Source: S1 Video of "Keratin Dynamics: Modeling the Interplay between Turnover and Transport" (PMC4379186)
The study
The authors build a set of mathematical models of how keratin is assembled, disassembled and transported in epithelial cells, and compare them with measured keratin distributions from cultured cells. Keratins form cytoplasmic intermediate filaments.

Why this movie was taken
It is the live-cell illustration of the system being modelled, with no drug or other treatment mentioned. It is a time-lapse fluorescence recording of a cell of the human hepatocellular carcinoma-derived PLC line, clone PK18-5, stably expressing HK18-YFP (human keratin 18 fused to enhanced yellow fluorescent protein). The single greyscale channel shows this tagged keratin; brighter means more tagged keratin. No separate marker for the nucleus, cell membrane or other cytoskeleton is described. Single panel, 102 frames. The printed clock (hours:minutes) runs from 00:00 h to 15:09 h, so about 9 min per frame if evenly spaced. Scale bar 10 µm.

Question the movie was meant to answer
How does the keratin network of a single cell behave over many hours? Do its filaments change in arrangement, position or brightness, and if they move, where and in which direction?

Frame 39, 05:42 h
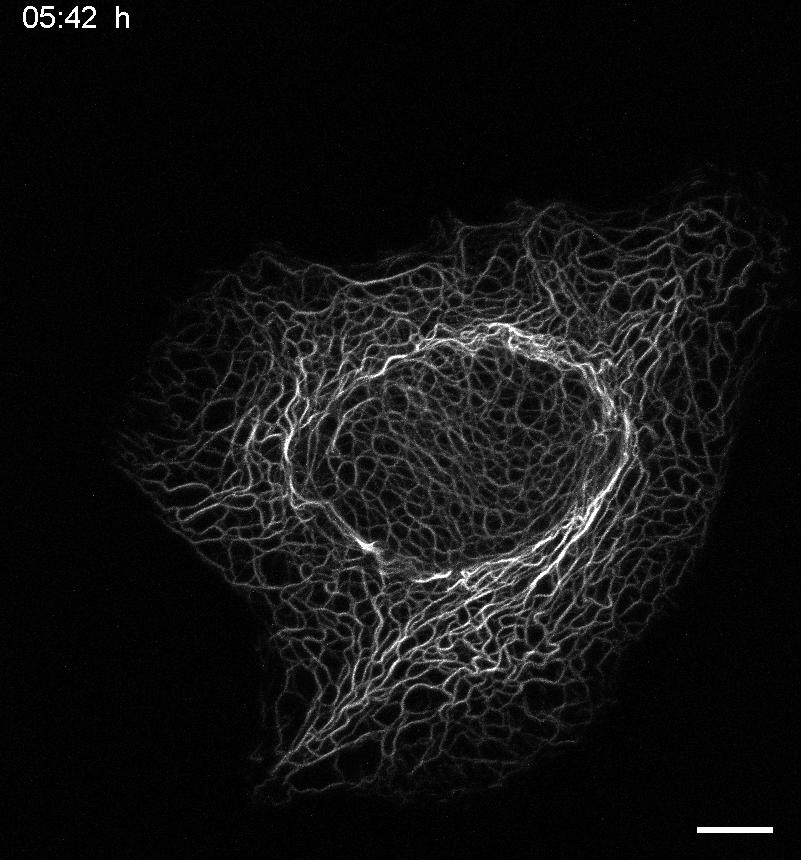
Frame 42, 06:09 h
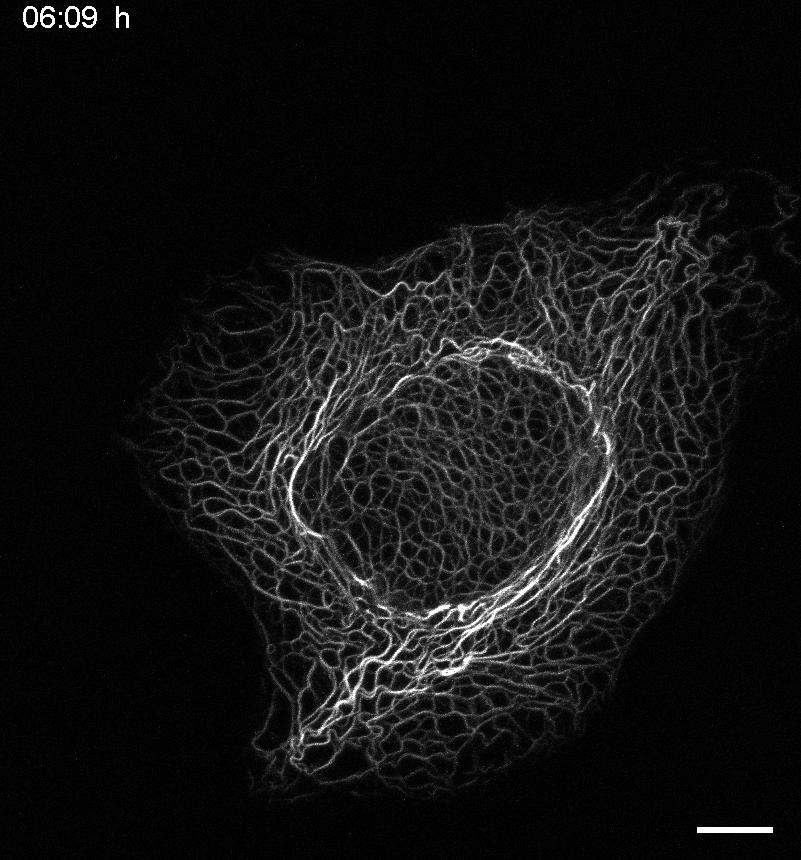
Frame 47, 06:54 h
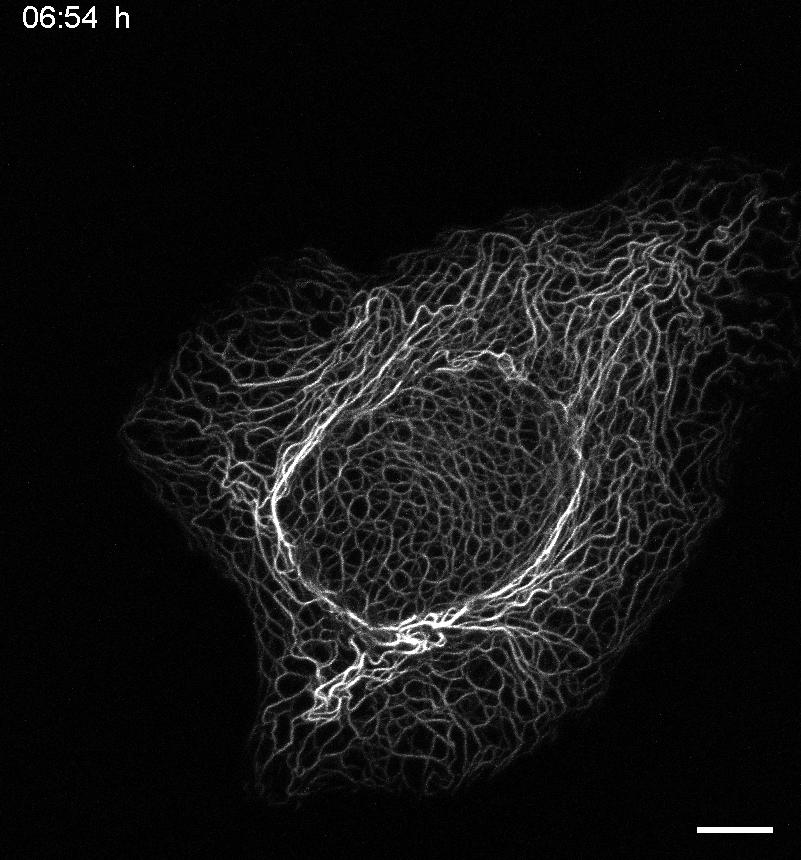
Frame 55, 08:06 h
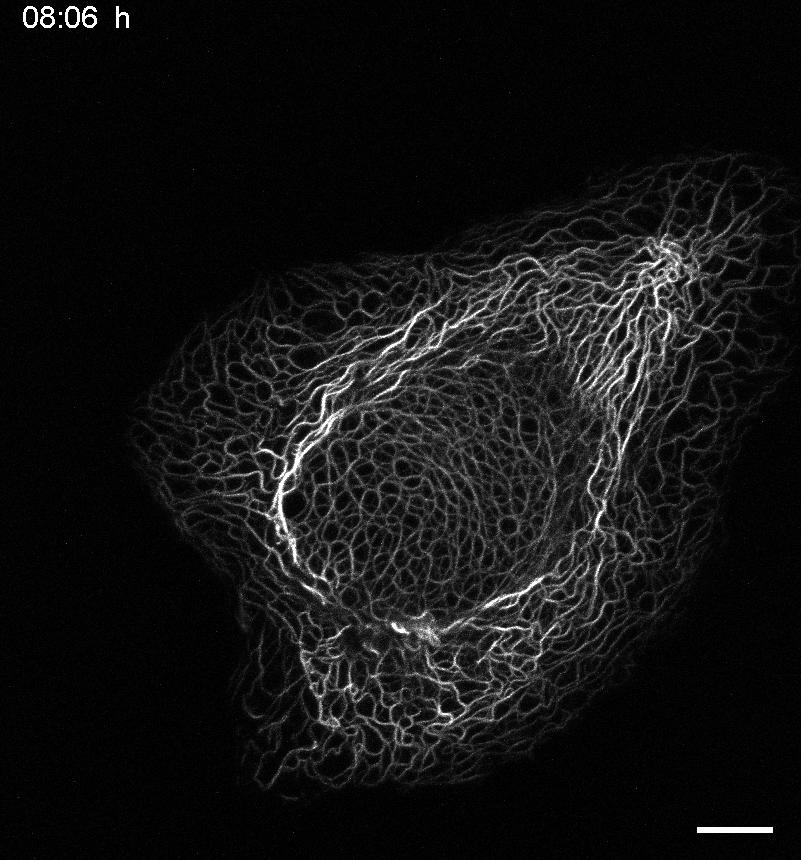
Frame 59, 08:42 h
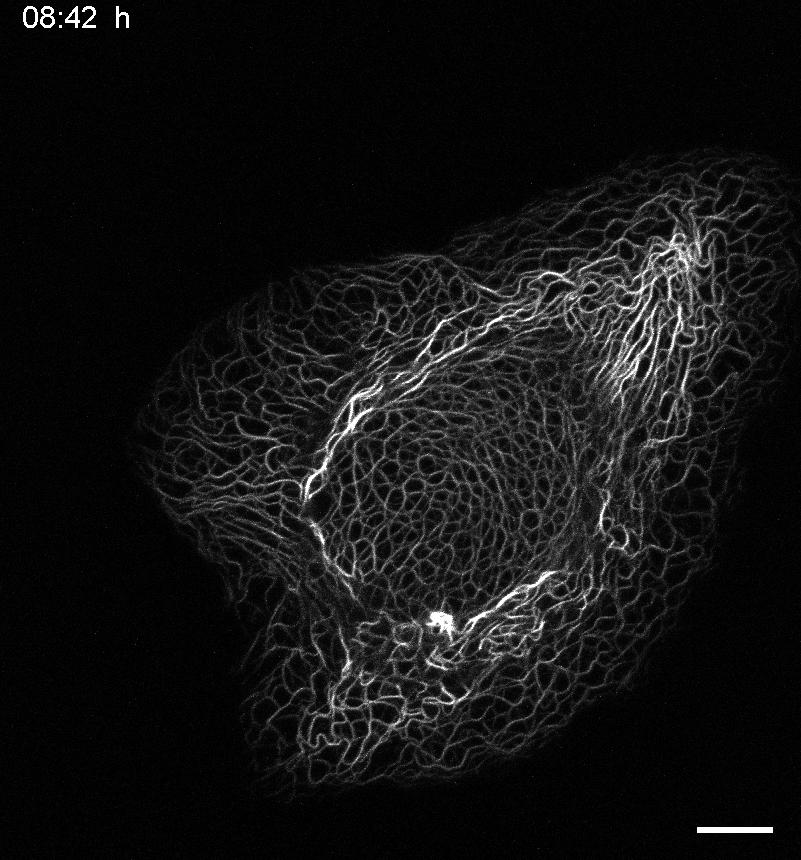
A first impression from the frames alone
The cage rotates when flanking cables are slack or short, and stops when long straight cables run along it. Seen: the notes measure about 35 degrees of turn before 05:06 h and 50-70 degrees in the same sense from about 10:00 h. The quiet period between them largely matches the time when long, straight cables lie along the cage: the old-front cables from 05:24 h, then the rear cable and the fan to the new corner from 07:39 h. Rotation restarts around 09:54-10:21 h, just as the rear cable splits into wavy strands, the fan's node spreads and a border cable near the old pointed corner fragments. It pauses near 12:00 h, when strands gather into a smooth bundle along the old-front border, then resumes while that bundle swings with the cage. Inference: tensed bundles may brake or tether a cage under persistent torque, and slackening frees it. The notes describe each event but do not link them. Alternatives: one actomyosin change causes both, or rotation itself slackens the cables. There are only two or three transitions in one cell.

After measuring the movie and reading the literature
Keratin cage turns intermittently; cable brake not supported
In one liver-cancer cell the keratin basket around the nucleus turns counter-clockwise on screen, rocks to and fro without net turning for about five hours, then turns again, and the straightness of nearby keratin cables changes in the direction expected of a brake at only three of seven starts and stops.

The first reader proposed that the keratin cage turns when neighbouring cables are slack and stops when they are straight. This is one cell, and the decisive tests, cutting bundles or labelling actin and nucleus, cannot be run. The test that could be run came out against the idea: straightness changed in the predicted direction at 3 of 7 starts and stops, and none of those changes exceeded ordinary variation.

The turning itself is real. Block matching recovered synthetic rotations to about 0.05 degrees. The mesh over the nucleus turned about 35 degrees counter-clockwise on screen by frame 33, with a reversal at 21-24; made no net turn from 34 to 68; then turned again from 69, pausing at 78-80. Three-frame matching gives the same pattern with smaller totals, and disagrees early at frames 16-18. The quiet period is a rocking of about one degree per frame, not a locked cage.

Straightness was measured with a line filter that responds to artificial waviness. Some evidence favours the reader: straightness and speed correlate at -0.55 to -0.64 in nine versions of the measure, three of them unlikely by time-shifting (p<0.05), and the stop at 20 and restart at 69 go the predicted way in nine and eight versions. But both curves drift slowly; the main stop at frame 33 goes the wrong way in all nine versions, and the first third shows no correlation (r=-0.10). A smooth bright bundle lies along the cage during the fastest early turning. A brake is therefore unsupported, not excluded; tension was never seen.

What the bundles do is clearer. In 3 of 5 turning bouts the bundle zone turns about as fast as the cage or faster; in the last 2 it lags. The one rear cable that could be traced was flat before the restart and grew wavier during turning, which hints that rotation slackens it, although straightness around the whole cage had begun to fall earlier. Elongation of the cell coincides with only 1 of 4 stops.

My best reading, at about 45 percent, is an intermittent rotational flow that carries cage and nearby bundles. An actomyosin driver is borrowed from published work, not observed here. The source paper mentions only inward motion; Fig 1 is a still, and Figs 2, 3, 7 and 8 are one-dimensional profiles. The nearest paper opened, on Caco-2 cells, reports continuous nuclear and cytoplasmic co-rotation driven by actomyosin. What is left as new is modest: in one cell, a keratin cage that turns in bouts separated by hours of rocking.

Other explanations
1. Straight or tensed cables brake the cage (about 15%). For: whole-movie r -0.55 to -0.64, p<0.05 in 3 of 9 versions; frames 37-101 r=-0.70 for the main metric (p=0.13) and p below 1/50 for three of the ring or long-line measures; annulus straightness falls before restart 69. Against: 3 of 7 transitions in the predicted direction; main stop wrong in 9 of 9 versions; r=-0.10 in frames 1-36; r=-0.37 after quadratic detrending. Images: fastest step of the early bouts (frames 31-33) with a smooth bright bundle along the lower-left cage, and a smooth bundle riding with the cage at 83-91. Tension is not measured.
2. Rotation buckles the cables (about 20%). For: rear-cable tortuosity rises after onset. Against: annulus-wide straightness falls earlier; one cable, one event.
3. Polarisation or elongation of the cell stops turning (about 10%): 1 of 4 stops.
4. Elastic tethering giving the rocking (about 5%): rocking is seen, but reversal also occurs at 21-24 in a round cell.
5. Tracking, drift or focus artefact (about 5%) for turn-pause-turn itself: synthetic recovery, ring agreement and no repeated frames argue against; the late total angle is uncertain.

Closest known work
Nearest: PMC12387757 (eLife 2025, opened by passages). Nuclei of isolated Caco-2 epithelial cells rotate with the cytoplasm at about 50 deg/h, driven by dorsal concentric actomyosin; latrunculin A or jasplakinolide stops it, nocodazole does not; migrating cells were excluded. Same: co-rotation around the nucleus in an isolated carcinoma-derived epithelial cell. Differs: always clockwise seen dorsally; here counter-clockwise on screen (viewing side unknown), roughly 9-17 deg/h in bouts, with reversals. Left as new: only that rotation is seen through a keratin cage, in bouts separated by hours of rocking, in one cell.
PMC4805305 (opened by passages): plectin depletion; 'stable perinuclear cage' persists; no rotation passage found.
PMC7067805 (opened by passages): keratin flow in migrating keratinocytes; 'rotat' hits only image registration.
PMC13558057, PMC10627833 (abstracts only): keratin bundling, cage and nuclear shielding, not rotation.
Ten searches of the open subset found no paper linking cable straightness to cage rotation; closed papers were not searched.

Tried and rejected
A skeleton tortuosity run timed out and was replaced by the line-filter ratio. Sector-wise straightness had mixed signs (r -0.70 to +0.31), so no sector was selected. The single-cable trace jumped to the wrong side of the cage at frame 50 and was used from 54 only. Outer-annulus rigid fits have low inlier fractions (0.14-0.56) and were replaced by median angular velocities. Aspect ratio as the switch: 1 of 4 stops. In my first draft I omitted that stop 20 goes the predicted way and tested only one version of the metric; both are corrected here. Could not be run: laser cutting, plectin or keratin loss, nuclear or actin marker, second cell.

